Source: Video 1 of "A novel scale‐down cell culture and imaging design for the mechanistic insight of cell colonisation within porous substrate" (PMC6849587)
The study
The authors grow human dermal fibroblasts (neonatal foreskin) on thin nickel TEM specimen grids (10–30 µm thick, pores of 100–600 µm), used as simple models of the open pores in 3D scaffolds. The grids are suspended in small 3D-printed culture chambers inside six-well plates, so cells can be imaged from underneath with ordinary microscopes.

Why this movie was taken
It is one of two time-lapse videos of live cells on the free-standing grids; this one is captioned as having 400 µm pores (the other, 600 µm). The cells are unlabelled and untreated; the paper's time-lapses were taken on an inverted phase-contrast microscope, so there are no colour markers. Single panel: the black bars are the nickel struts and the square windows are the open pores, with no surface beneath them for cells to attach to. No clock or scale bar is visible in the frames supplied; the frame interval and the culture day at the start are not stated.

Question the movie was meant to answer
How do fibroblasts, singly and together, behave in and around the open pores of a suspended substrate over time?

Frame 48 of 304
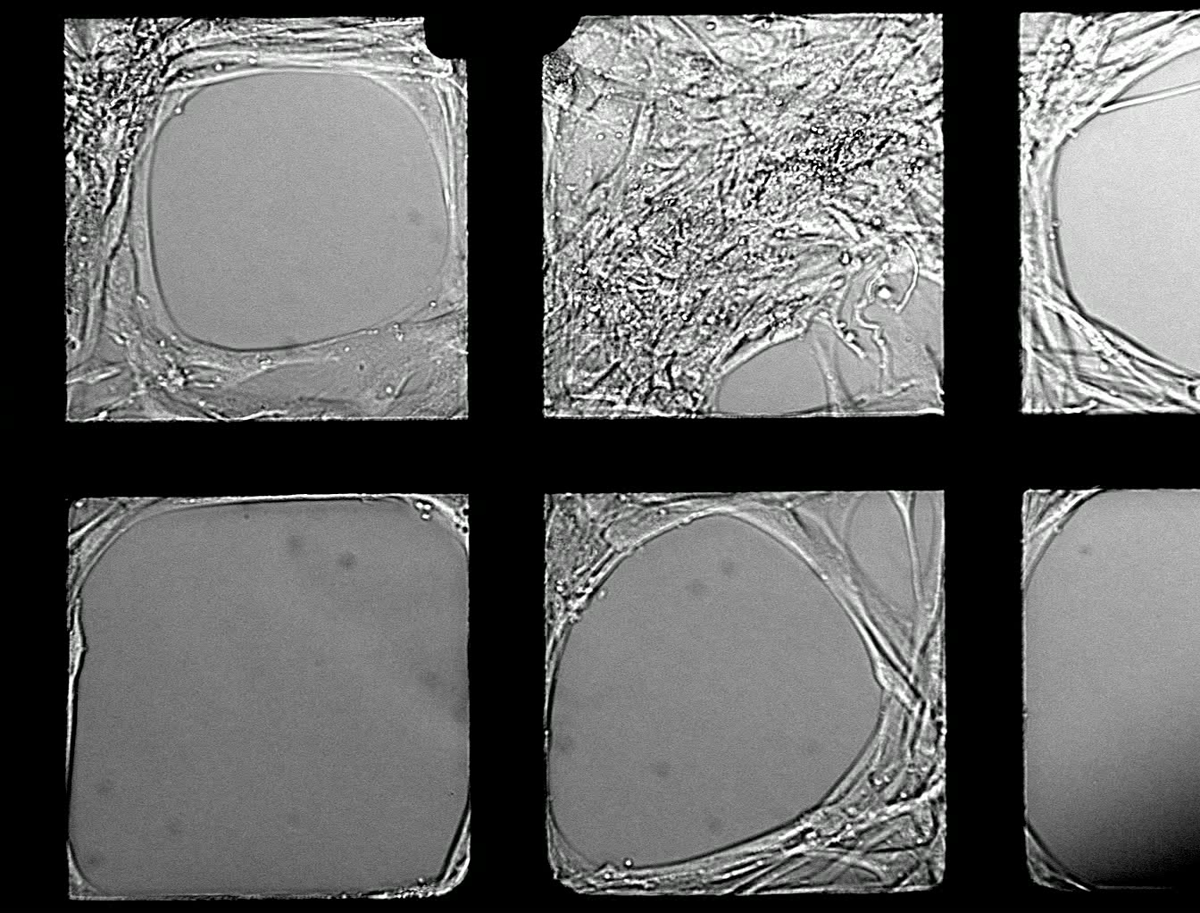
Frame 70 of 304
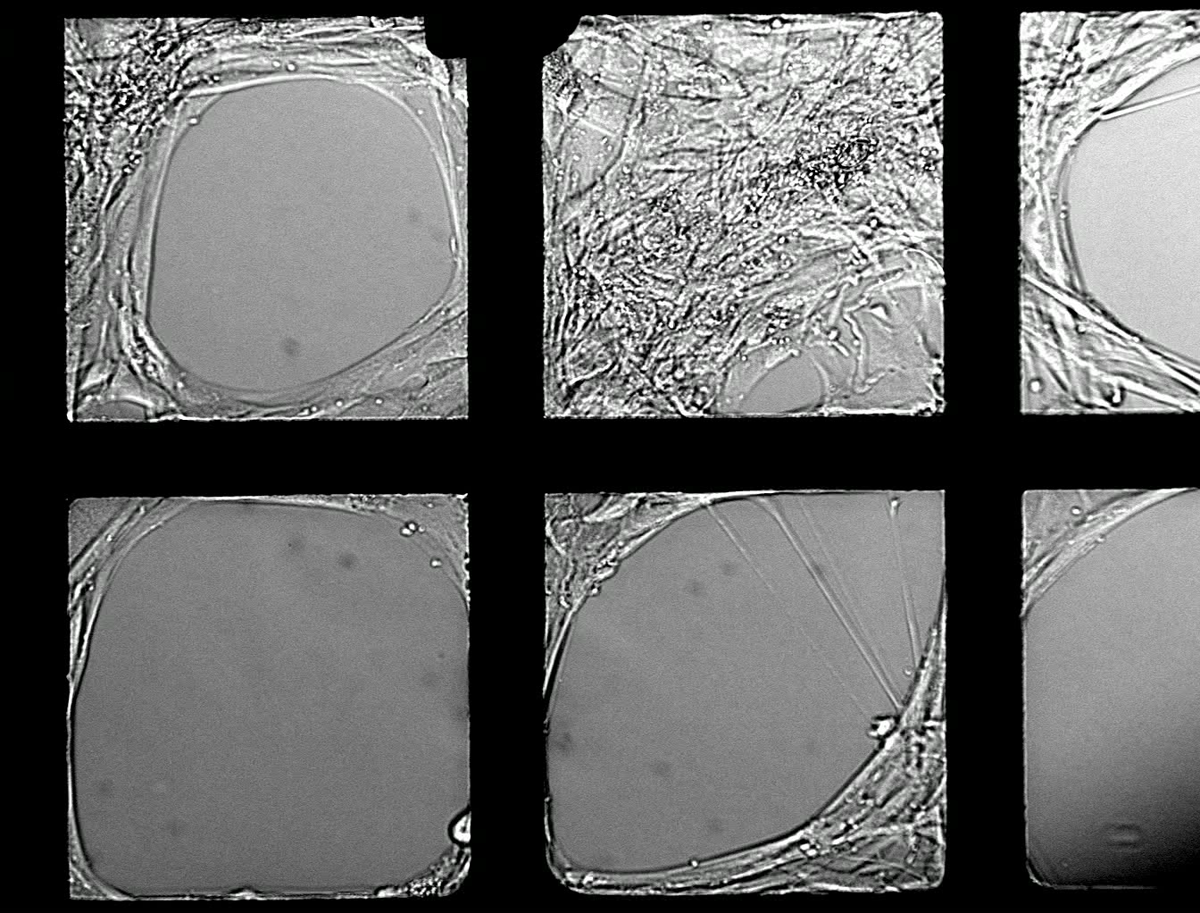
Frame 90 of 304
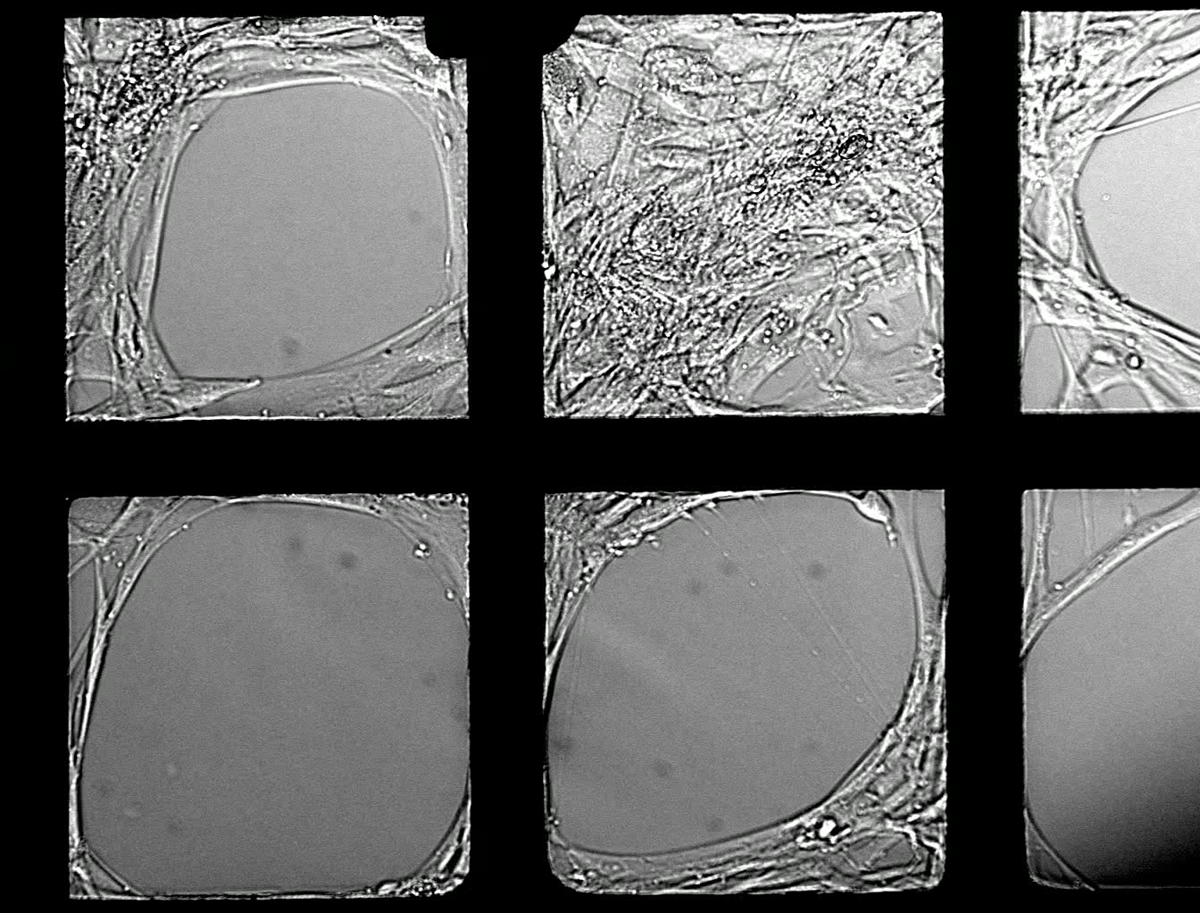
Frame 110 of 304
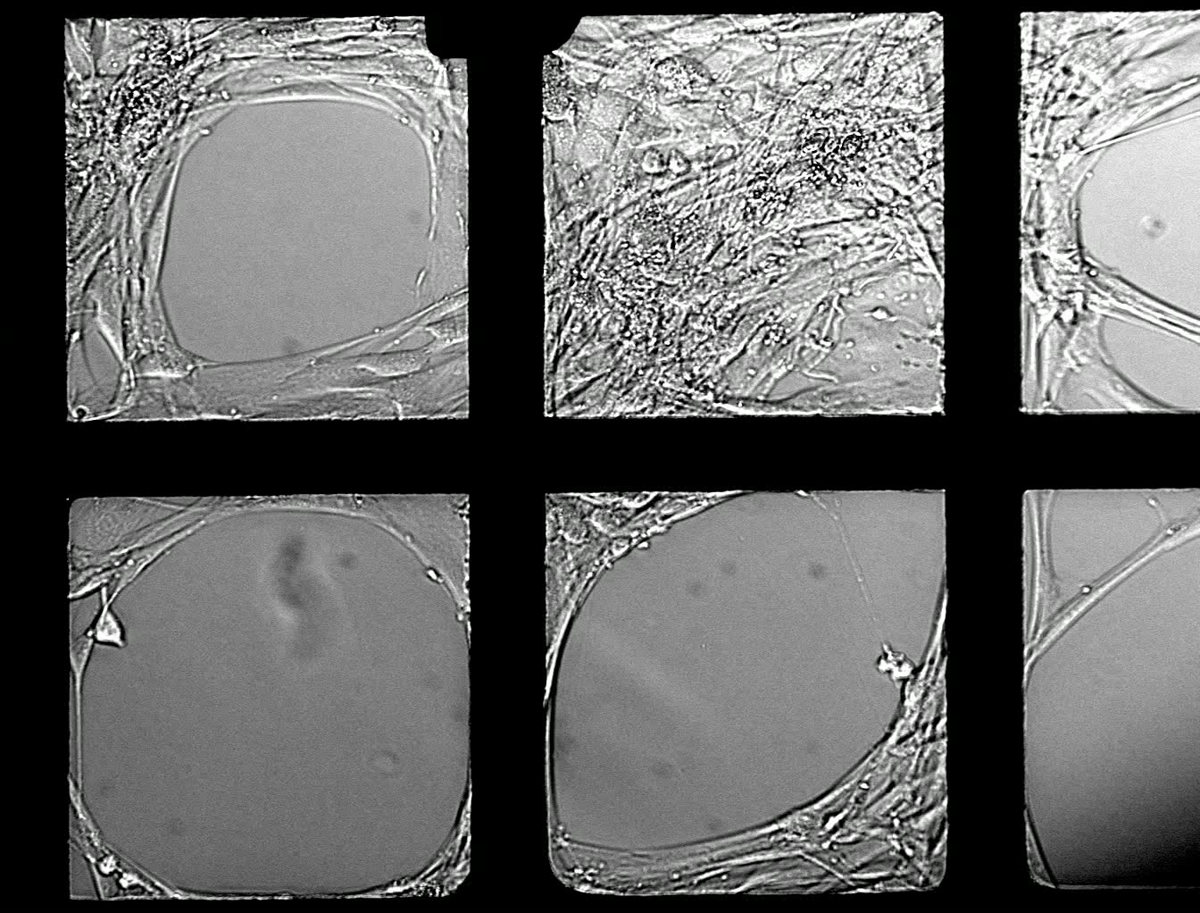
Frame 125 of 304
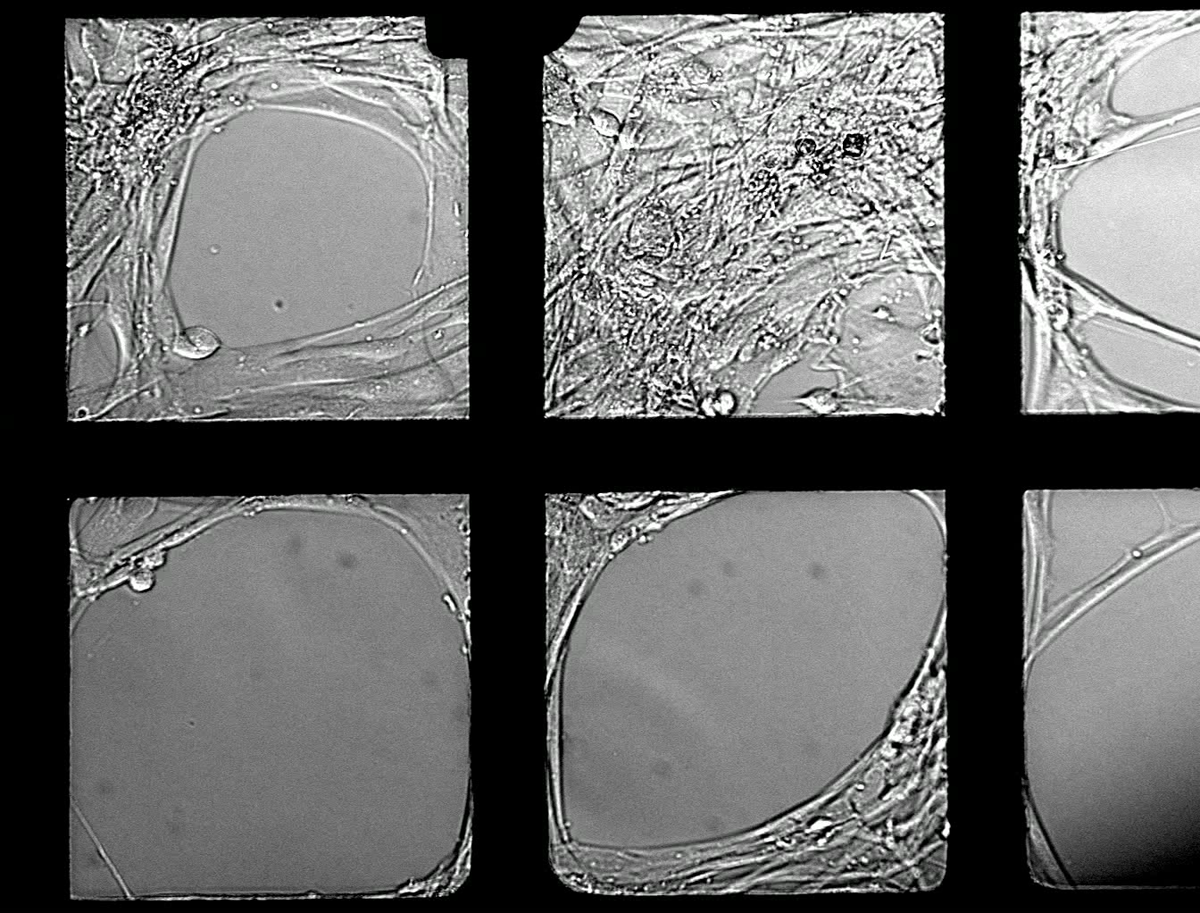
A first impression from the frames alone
Probable mitotic rounding comes before loss of thin suspended bridges, while thicker tissue survives it. Seen: twice in the lower middle pore a spread cell on a thin corner bridge rounds into a ball, looks paired or lobed, and the bridge thins or fails within several frames, leaving fine threads. A lower left corner lining follows a similar order. Rounding inside the dense mass, the upper left sheet and the left wall of the lower middle pore leaves the tissue intact. Known: many adherent cells dismantle most focal adhesions at mitotic entry. Inference: where one or two cells carry the whole span, division may be a structural hazard, so proliferation could slow pore bridging until the tissue is redundant. Counter-evidence: several other failures show no visible rounded cell.

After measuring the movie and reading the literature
Dividing cells sometimes lose their suspended bridges
In one movie of skin fibroblasts hanging across open holes, 2 of 14 bridge losses happened beside a cell that had just rounded up to divide, while 10 of 14 happened with no rounding cell on the failing strand.

Fibroblasts crossing an open pore have nothing beneath them, so a span survives only while its cells hold both ends. The reader proposed that division is a weak moment. The tests that could settle this (labelled chromatin and adhesions, blocked mitosis, matched undivided bridges, a second movie) could not be run, and the census here goes mostly against a general rule: of 14 failures picked by eye, 2 have a rounding, dividing cell on the failing structure, 1 fails well after a nearby division, 1 snaps before its cell rounds, and 10 show no rounded cell on the failing strand.

The dividing cells are real by shape. In the lower middle pore an edge cell thickens, is a ball by frames 60-61 and two-lobed at 65, leaving taut threads. Free pore area is lowest at 58 and rises over about 59-61, with the largest step at 67. Two neighbouring strands that never rounded narrow over the same frames, so rounding could have started the loss or been part of it.

The reader's other two examples are weaker. The second cell rounds on the upper strut at about 92 and divides by 97; the bridge beside it keeps its width until it disappears at 105-106. In the lower left pore an elongated cell draws thin, snaps between 108 and 109, and only then becomes a ball. A different cell divides in the corner while its lining persists.

One better case was missed. At 268 a cell rounds on the pore edge; at 275 the thin film beside it vanishes while the cell is still round, and it divides at 276-277.

Against a rule, a multicellular sheet in the upper left pore develops a hole and collapses at 57-58 with no rounding, and many roundings, even along thin linings, do no visible harm. Failures follow rounding in the same pore more often than shifted timings predict (7 of 14 within 10 frames, null 1.8), but one of six versions misses significance (p=0.059) and most pairs are on different structures.

The source paper reports bridge cells stretching until they rupture, and the nearest opened study describes the same ripping; neither mentions division in the passages read. Adhesion loss at mitotic entry is well known, and adhesion loss can itself cause similar rounding.

I conclude that stretching and slipping probably explain most failures. Mitotic rounding as a local trigger remains possible for two events in one movie. A general division hazard, or slower bridging through proliferation, is not shown.

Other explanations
1. Reverse order: lost attachment or tension makes a cell round (about 20% as the main account). For: LL 108-111, a drawn-out cell snaps and then rounds; HeLa cells losing adhesion also round and leave retraction fibres (PMC10165398); in event 1 the onset of opening cannot be ordered against rounding. Against: LM 60-65 and LM 268-277 round in place and then divide, which simple recoil does not predict. The drawing-out in event 3 could itself be early mitotic retraction; the movie cannot say.
2. Coincidence (about 15% for everything): failures and divisions are both common mid-movie. For: most same-pore pairings are on different structures; only 2 of 14 share one. Against: close timing in event 1, film loss in contact with a round cell at LM 275, and the above-chance same-pore count, which does not test same-structure causation.
3. Death or blebbing rather than mitosis (about 5%). For: daughters bleb for many frames and the LL 2-8 cell is irregular and blebbed. Against: a smooth ball, then two equal lobes.
4. Artefact such as stage movement or focus change (under 2%): drift corrected, no duplicated frames, failures confined to single pores.

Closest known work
Nearest opened: PMC3440599 (in part): fibroblasts on porous PDMS; most elongated single fibroblasts "ripped" on pores over 150 um and re-attached; pore sealing was non-linear; astrocyte sheets were torn by the pull of neighbours. Same: thin suspended cells fail. Differs: no link to division in the passages read. Left as new: only that 2 of 14 losses here sit beside a rounding, dividing edge cell.
PMC6849587 (source, opened): same movie; bridge cells stretch and rupture; no link to division.
PMC10165398 (opened in part): partial de-adhesion causes rounding like mitotic rounding, with retraction fibres; supports the reverse-order rival. Differs: HeLa on a flat substrate.
PMC6122981 (not opened, abstract opening only): adhesion disassembly, rounding and retraction before division, CDK1-linked.
PMC9106588 (not opened, abstract): CDK1-cyclin B1 drives focal adhesion disassembly at mitotic entry. Same proposed mechanism; no suspended bridges.
PMC10964716 (not opened, abstract): mitosis may temporarily weaken contacts; zebrafish mastl mutants lose cells from tissue. Closest statement of mitosis as a tissue hazard; embryo mutant.

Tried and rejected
A first round-cell template was too strict (one track). A multi-size version found 10 tracks including events 1-3 but missed many divisions in dense tissue, so the rounding list was completed by eye, unblinded. Largest-hole area flips when a thread crosses a pore (UL after 238, LR 150-156), so steps were scored on total free area. Event 1 kymograph widths are noisy because strands are summed. The automatic step list and the curated list differ: several automatic steps (for example LL 35, UL 182, UR 182 and 201, LR 40 and 100) were not each inspected for rounding, and the gradual LR losses at 146-158 are not in it. The same-pore shift test looked significant at most windows but one was not (p=0.059); I do not treat it as causal, since it ignores position within the pore, the lists are hand-made and both event types cluster in time. No same-structure null was run. UR 121 and UL 160 were checked as further cases and rejected. Frame interval unknown, so times are in frames. Nine literature searches gave no direct match.

